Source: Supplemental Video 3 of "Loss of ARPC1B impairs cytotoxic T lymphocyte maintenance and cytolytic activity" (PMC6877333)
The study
The authors ask what the Arp2/3 complex, which nucleates branched actin filaments, does in CD8 cytotoxic T lymphocytes (CTLs). They use mouse OT-I CTLs treated with an Arp2/3 inhibitor (CK666) or an inactive control compound (CK689), and human CTLs from patients lacking the ARPC1B subunit.

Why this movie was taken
It is the control for a comparison of cell motility with and without Arp2/3 inhibition. The cells are OT-I CTLs treated with CK689 (90 µM, added 10 min beforehand and kept on during imaging), moving on ICAM-1. No target cells are described for this movie. They express EGFP-Lifeact (green), which labels filamentous actin. Single panel, spinning-disk confocal; Z-stacks with 1 µm steps were taken, but whether a slice or a projection is shown is not stated. One frame every 3 s for 5 min. Scale bar 5 µm; no clock is printed.

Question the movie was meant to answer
How do control CTLs move, and how do their shape, edges and actin distribution change over time?

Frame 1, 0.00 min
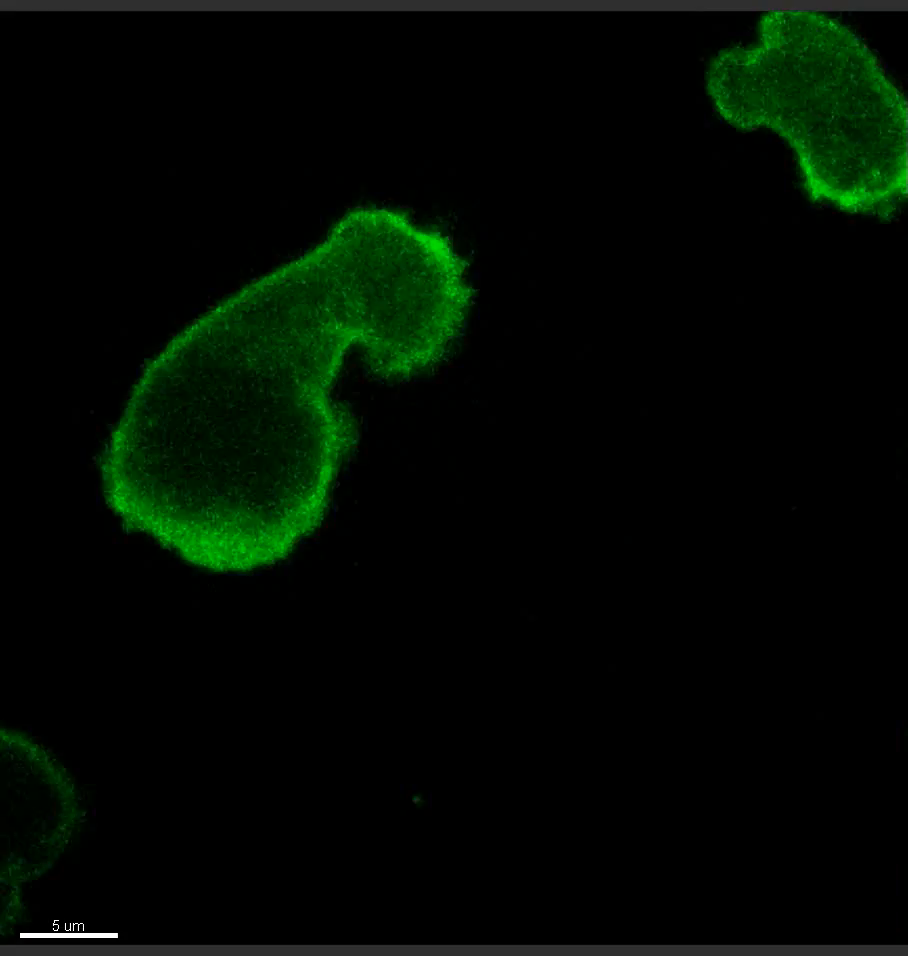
These CTLs are crawling killer cells, which search for targets by amoeboid migration. From other work, LFA-1 on a T cell grips ICAM-1, while Arp2/3 branches new filaments off existing ones at the leading edge; their growth pushes out a thin lamellipodium, and myosin II contracts the cortex and pulls the rear, or uropod, forward. CK689 should leave Arp2/3 active, so this movie shows the normal behaviour against which CK666-treated cells are judged. Lifeact reports all filamentous actin, branched or not.

The central CTL is already polarised: it is about 20 µm long, with a wide body joined through a one-sided waist to a smaller lobe. F-actin is concentrated in the cortex, thin along the smooth convex flank but broadened into a dense band a few micrometres deep at the end of the wide body, as expected of a lamellipodium. The small lobe also has an actin-rich margin, with short spiky projections. The dark, actin-poor interior of the wide body probably holds the nucleus, which in migrating T cells usually sits ahead of the uropod. That makes the wide end my guess for the front, but the lobe could be a competing protrusion, and only movement will decide. The neighbouring CTL near the top is also lobed, with stronger actin at one end.

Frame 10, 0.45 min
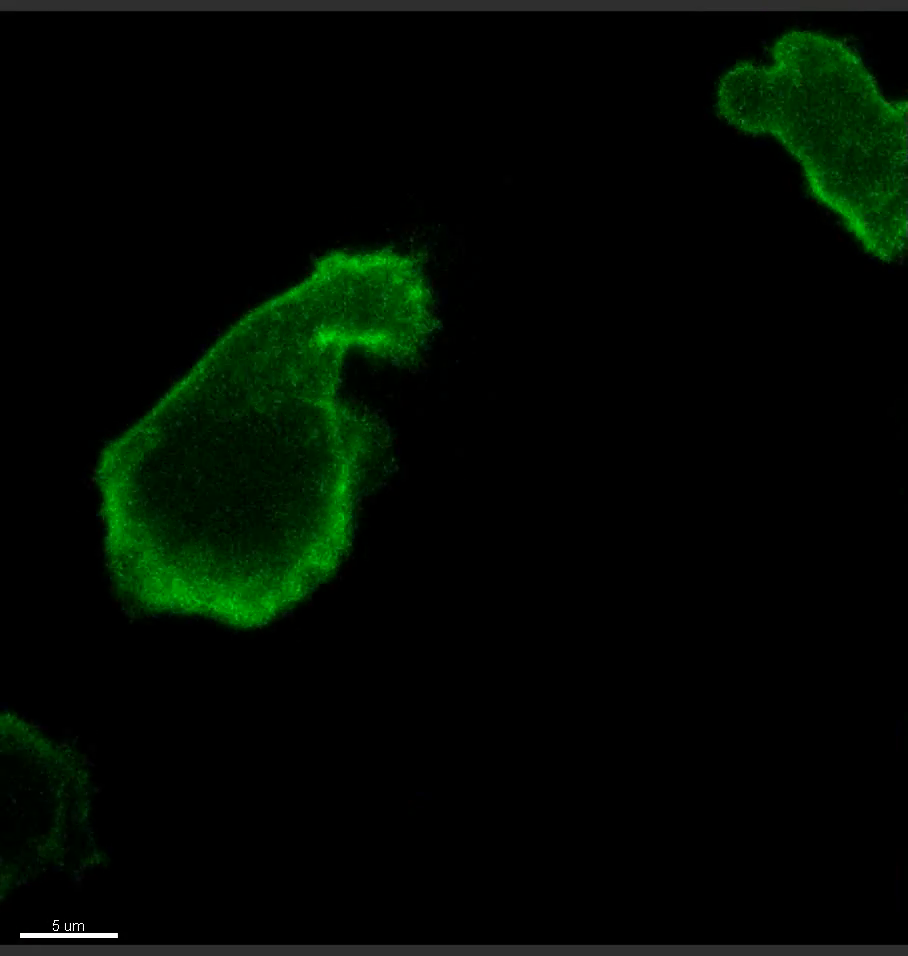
The wide end is the front: the central CTL pushes it forward about 3 µm in 27 s, roughly 6 µm/min, a brisk amoeboid pace. The small lobe is drawn the same way by about 2 µm and shrinks, so it is behaving as the uropod rather than a competing protrusion. The actin-poor interior, probably the nucleus, travels with the front.

The leading F-actin band persists while the edge advances and now wraps further up both sides of the wide body, consistent with continued Arp2/3-driven assembly. A faint, thin sheet also spreads about 2 µm from the flank near the waist, apparently a side lamellipodium.

At the rear, F-actin builds from about 0.15 min into a dense bar along the concave side of the lobe, as the lobe narrows. This may be contractile actomyosin squeezing the rear, but folded or compacted cortex would look similar; myosin is not labelled. The upper neighbour's actin-rich end also advances, with its round lobe trailing.

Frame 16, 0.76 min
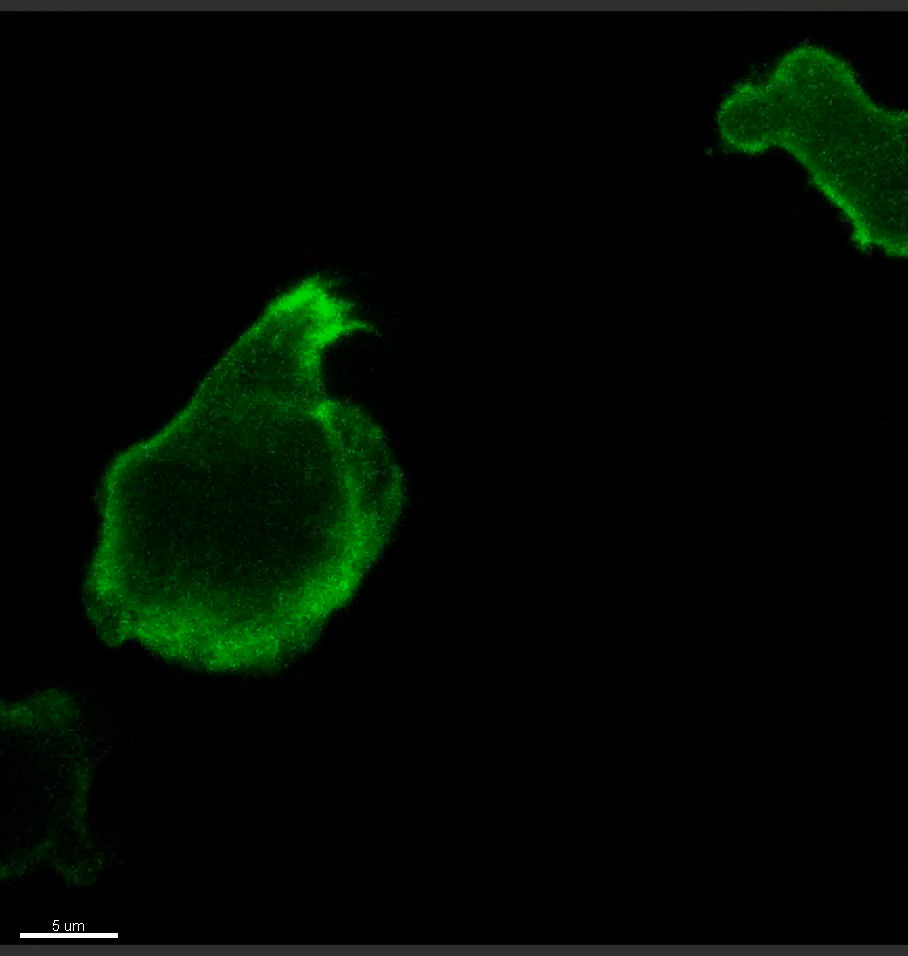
The central CTL is retracting its uropod while its front keeps pushing: the leading edge gains about another 2 µm in 18 s, roughly 7 µm/min, and the body follows. The rear lobe narrows from about 5 µm to a tapered tail, and its dense concave bar and outer actin margin close together into one bright cap. That convergence shows that compaction accounts for at least some of the rear brightening; actomyosin contraction is the likely driver. Spikes a micrometre or two long emerge from the cap as its margin withdraws, pointing away from travel. They are probably retraction fibres, still held by LFA-1 on ICAM-1, rather than exploratory filopodia.

The side lamellipodium persists and matures. It fills out along the flank to nearly 3 µm wide, gains an actin-rich rim and becomes continuous with the leading band, while the older cortex remains as a line inside it. Branched assembly is thus probably spreading around the front, and this could begin a turn. A small lobe also forms at the opposite front corner.

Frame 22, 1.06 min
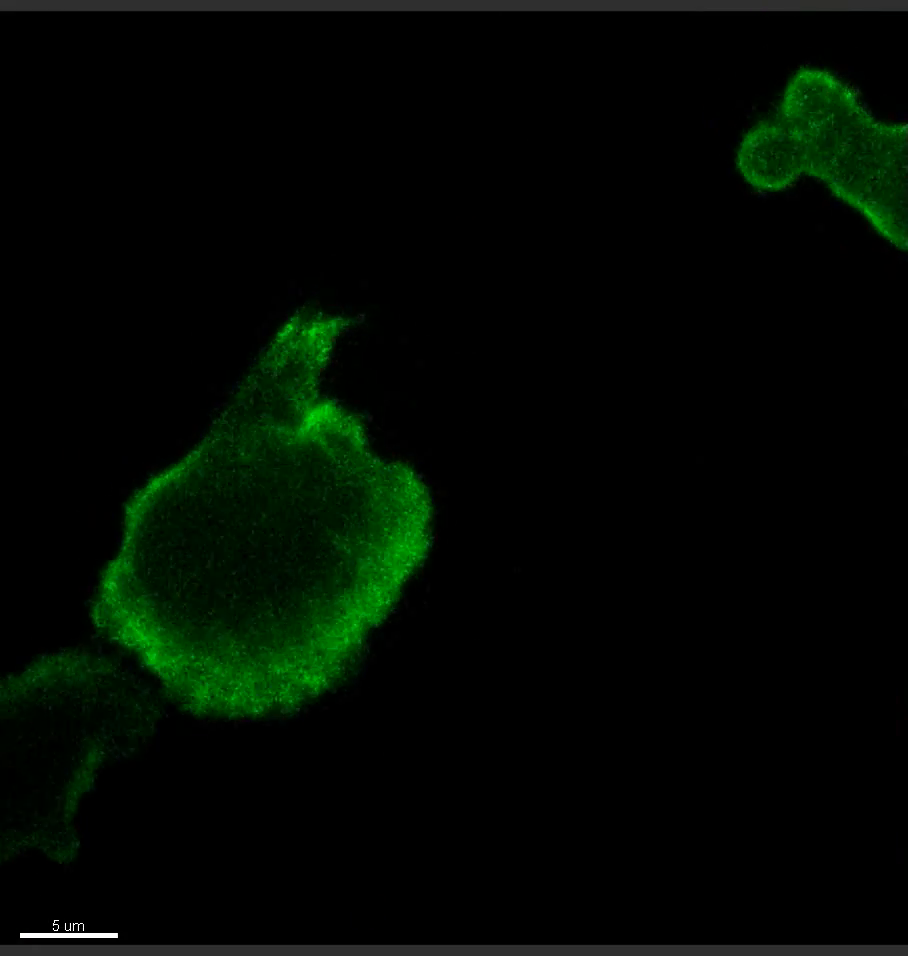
The central CTL is turning its side lamellipodium into part of a broad front while the uropod keeps retracting. The leading edge gains about 2.3 µm in 18 s, nearly 8 µm/min, and the same flank moves outward about 1.4 µm as the opposite one draws in. This supports the suspected turn, though the shift is still modest. The old cortical line inside the sheet fades as F-actin fills it, so the old cortex has probably been dismantled while new branched network assembled outside it.

The rearmost part of the sheet does not join the front: it shortens into a dense, bright fold beside the tail base, probably crumpling as adhesion or assembly fails there. The tail tip advances about 1.6 µm and narrows, but its cap dims, suggesting filament disassembly, or a change in height out of focus.

The lower neighbour spreads a faint lamellipodium about 4 µm, almost to the CTL's front corner, where the small lobe flattens away. The upper neighbour's trailing lobe rounds up behind a tightening neck.

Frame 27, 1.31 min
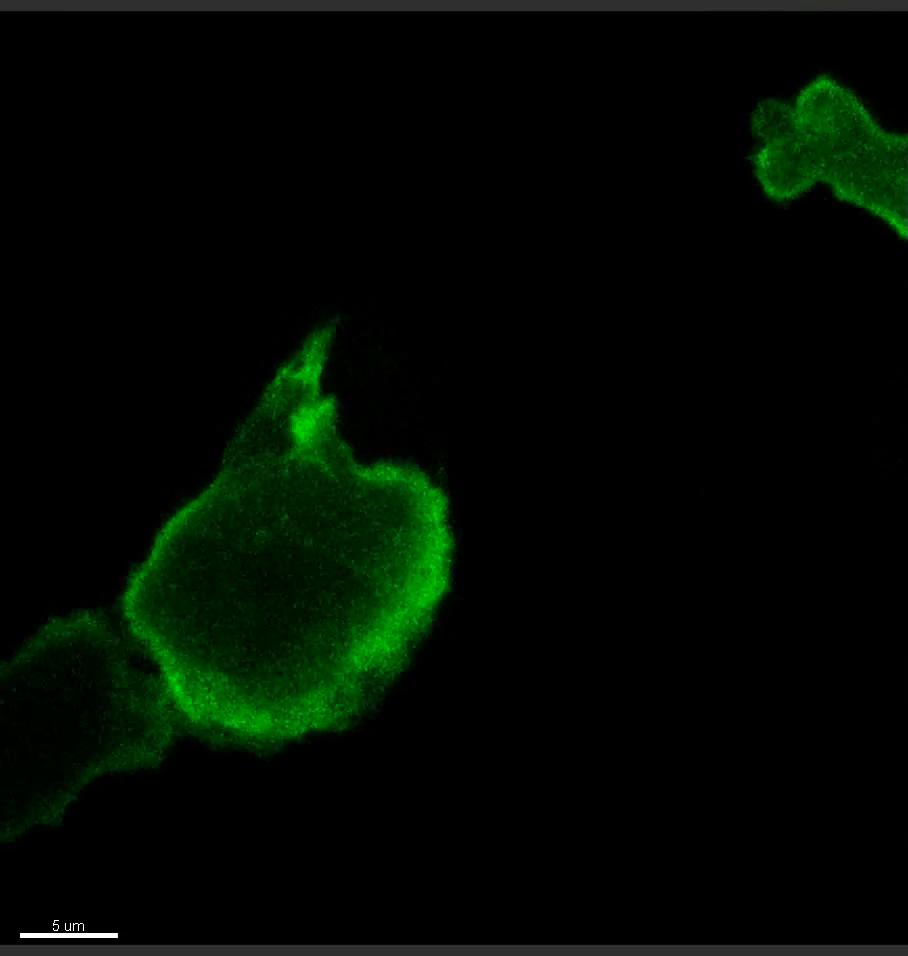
The central CTL is continuing its turn toward the side-lamellipodium flank. That flank gains about 1 µm in 15 s while the opposite front corner withdraws about 1.5 µm and its actin band thins to a cortical rim. The front still advances about 1.5 µm, near 6 µm/min. Along the flank, the F-actin band becomes narrower and sharper; ahead of it, a fainter fringe appears around the front, probably a fresh, thinner lamellipodial sheet.

The tail tip moves forward only about 0.3 µm while narrowing to a strand, so it is probably held by residual LFA-1 adhesion and stretched by the advancing body. The fold compacts into a dense focus that barely moves over the ICAM-1, consistent with local attachment.

The lower neighbour's sheet now reaches the CTL's retreating side, so contact could contribute to the turn, which began earlier. The upper neighbour grows a round, initially actin-poor bulge, probably a pressure-driven bleb, and its neck widens again, so the earlier tightening was transient.

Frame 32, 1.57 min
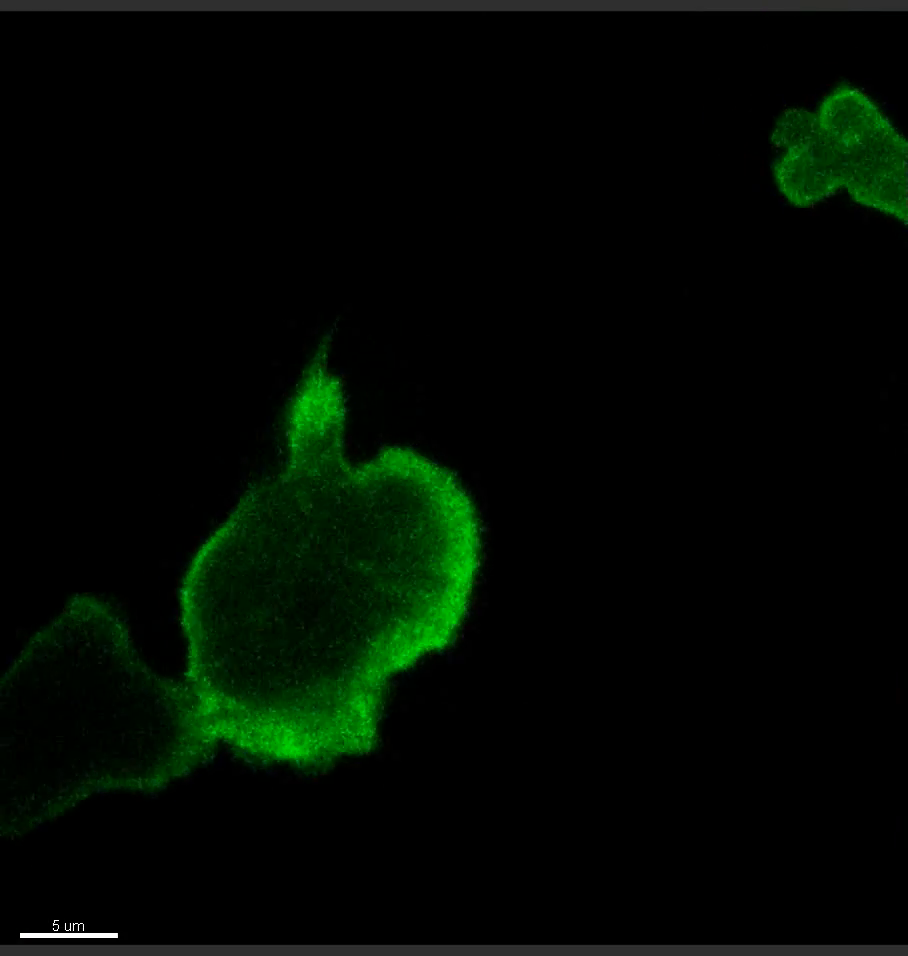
The central CTL is shifting sideways toward its new flank, withdrawing the old flank faster than the new front grows. The retreating flank moves in about 3 µm in 15 s, near 11 µm/min, and keeps only a thin cortical rim, while the side-lamellipodium flank advances about 1.4 µm behind its deep F-actin band. That asymmetry fits branched assembly on one side and contraction on the other.

The front itself splits: the edge stalls between the flank band and an actin-dense front lobe, leaving a notch from about 1.41 min, so the fringe there did not mature. The two protrusions may now compete.

At the rear, the actin-poor side of the tail pulls in, and the dense focus elongates and merges with the tail strand into one column. The thin tip stays put, supporting its anchorage to ICAM-1.

The lower neighbour's sheet tapers to the contact and follows the CTL about 1.5 µm, suggesting cell–cell adhesion or continued protrusion. The upper neighbour's bleb persists as its rear moves on.

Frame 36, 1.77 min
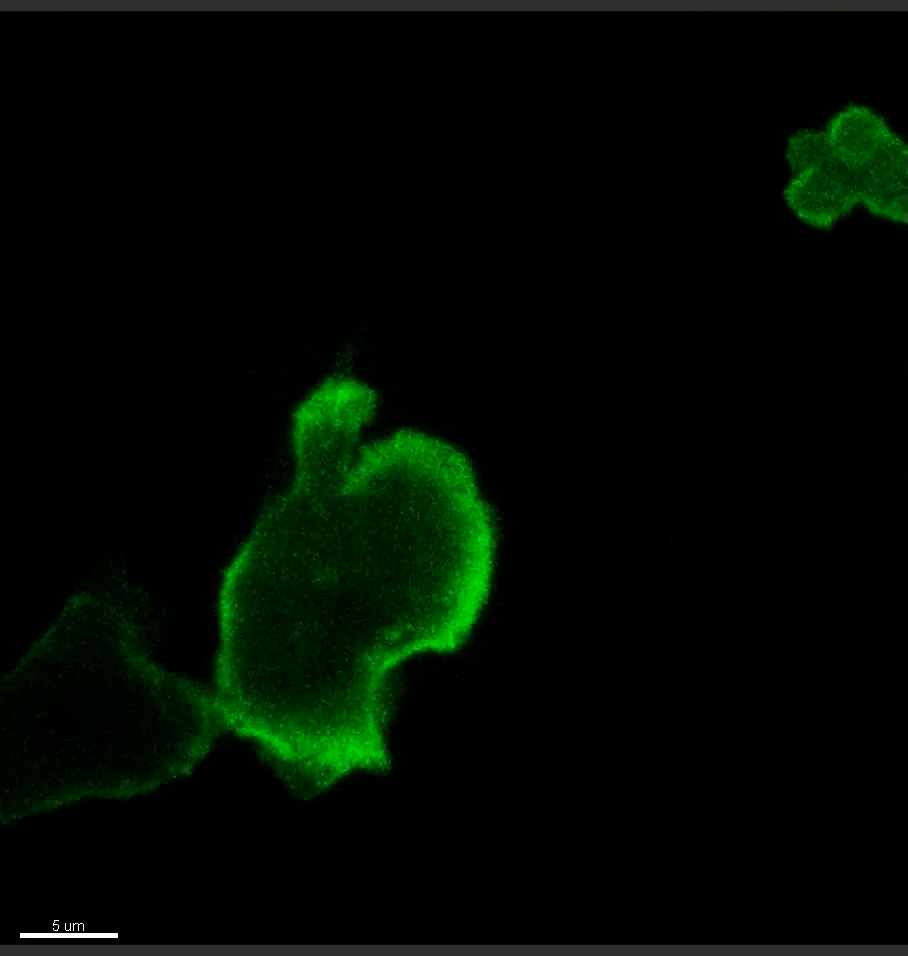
The central CTL is still choosing between two fronts while its body slides toward the new flank. The old flank withdraws another 1.9 µm in 12 s, over 9 µm/min, while the new flank gains only about 0.7 µm, so its width shrinks mainly by retraction. The flank lamellipodium also curls about 0.9 µm toward the rear, deepening the cleft beside the tail, which suggests that branched assembly is spreading along this margin.

The notch deepens as its broad F-actin band thins to a sharp rim, probably through local loss of assembly and inward pull. The front lobe is still active: its dense band compacts, and a faint sheet pushes about 1.3 µm beyond it.

The tail's terminal strand fades and shortens, consistent with ICAM-1 release, though it may have left focus. Its dense cap barely advances, but widens toward the new flank, probably as tension redistributes.

The lower neighbour's contact narrows but follows the CTL, which favours adhesion. The upper neighbour carries its rounded rear lobes forward about 1 µm.

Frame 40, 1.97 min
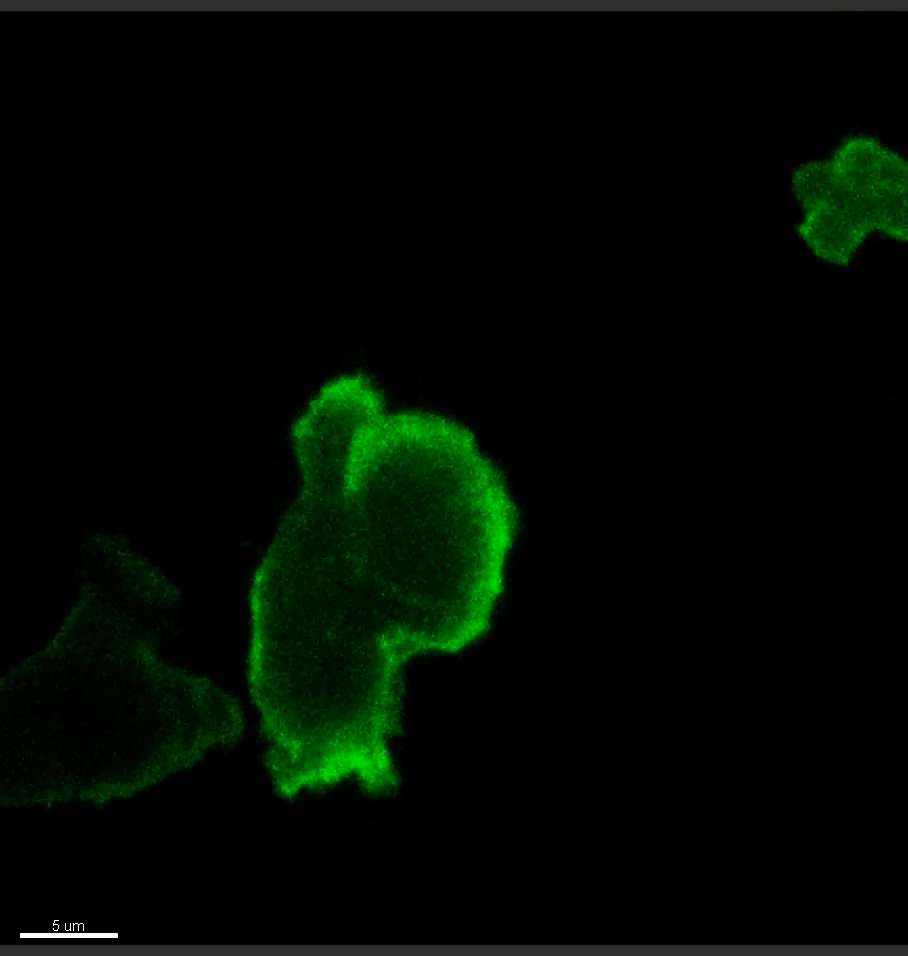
The central CTL is now favouring its new flank over its front lobe. The flank speeds up, gaining about 1.3 µm in 12 s (over 6 µm/min), while the old flank withdraws about 1.6 µm and the front lobe makes almost no net advance. In that lobe, F-actin fills the faint sheet out to its edge, leaving a ragged, two-pointed rim, so assembly continues there without net extension, perhaps balanced by retrograde flow. The flank lamellipodium also curls another 0.9 µm rearward and closes the cleft against the tail, supporting spreading branched assembly.

The tail's terminal strand nearly vanishes, yet its cap does not advance, so that strand was not the main tether. The cap's F-actin thins to a rim, probably through disassembly or movement out of the focal plane.

By 1.92 min the lower neighbour loses contact without recoiling, which weakens my adhesion reading; its tip had probably followed largely by protrusion. It also extends a faint sheet of about 3 µm from its rearward corner. The upper neighbour advances about 1.5 µm as its round bulge loses its distinct outline.

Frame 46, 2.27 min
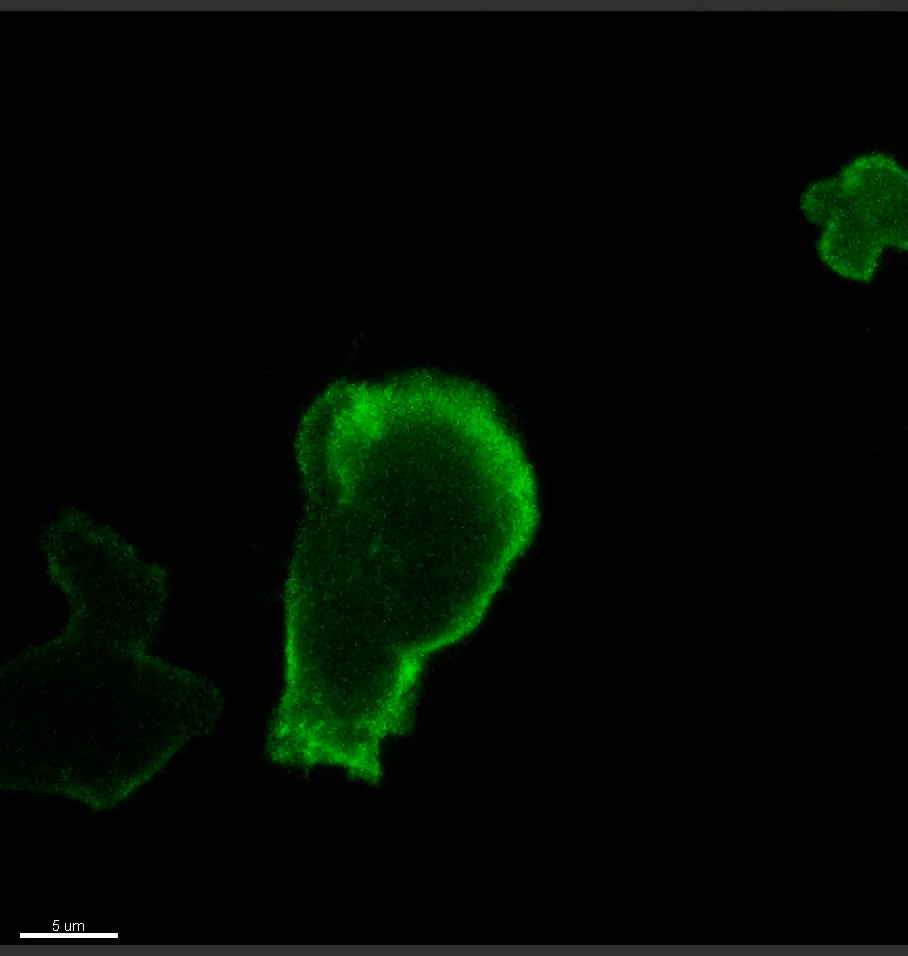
The central CTL is reversing: its new flank becomes the only front and engulfs the old tail, while the original front lobe gives way and turns into the rear. The flank's margin beside the old tail gains about 2.1 µm in 18 s (7 µm/min) and its outer side about 1.2 µm, so the leading edge now faces the way the tail used to point. The old tail's tip stays put and its F-actin rim dims. By about 2.2 min the flank front has drawn level with it and the cleft between them has closed. The cleft's former edge persists as a dense F-actin arc inside the cell, probably old cortex or a fold between the joined parts.

The original front lobe, about 6 µm wide, now withdraws 0.7–1.0 µm, and its dense F-actin breaks into patches, consistent with failing branched assembly and partial release from ICAM-1. The old flank withdraws another 1.8 µm, and the notch between this lobe and the new front becomes shallower. Polarised neutrophils often steer their existing front through a U-turn instead of repolarising (PMC8595366); this CTL instead hands the lead to a side protrusion.

The lower neighbour withdraws its former contact tip about 1.3 µm and extends its other protrusion about 1.4 µm, so it too is redirecting.

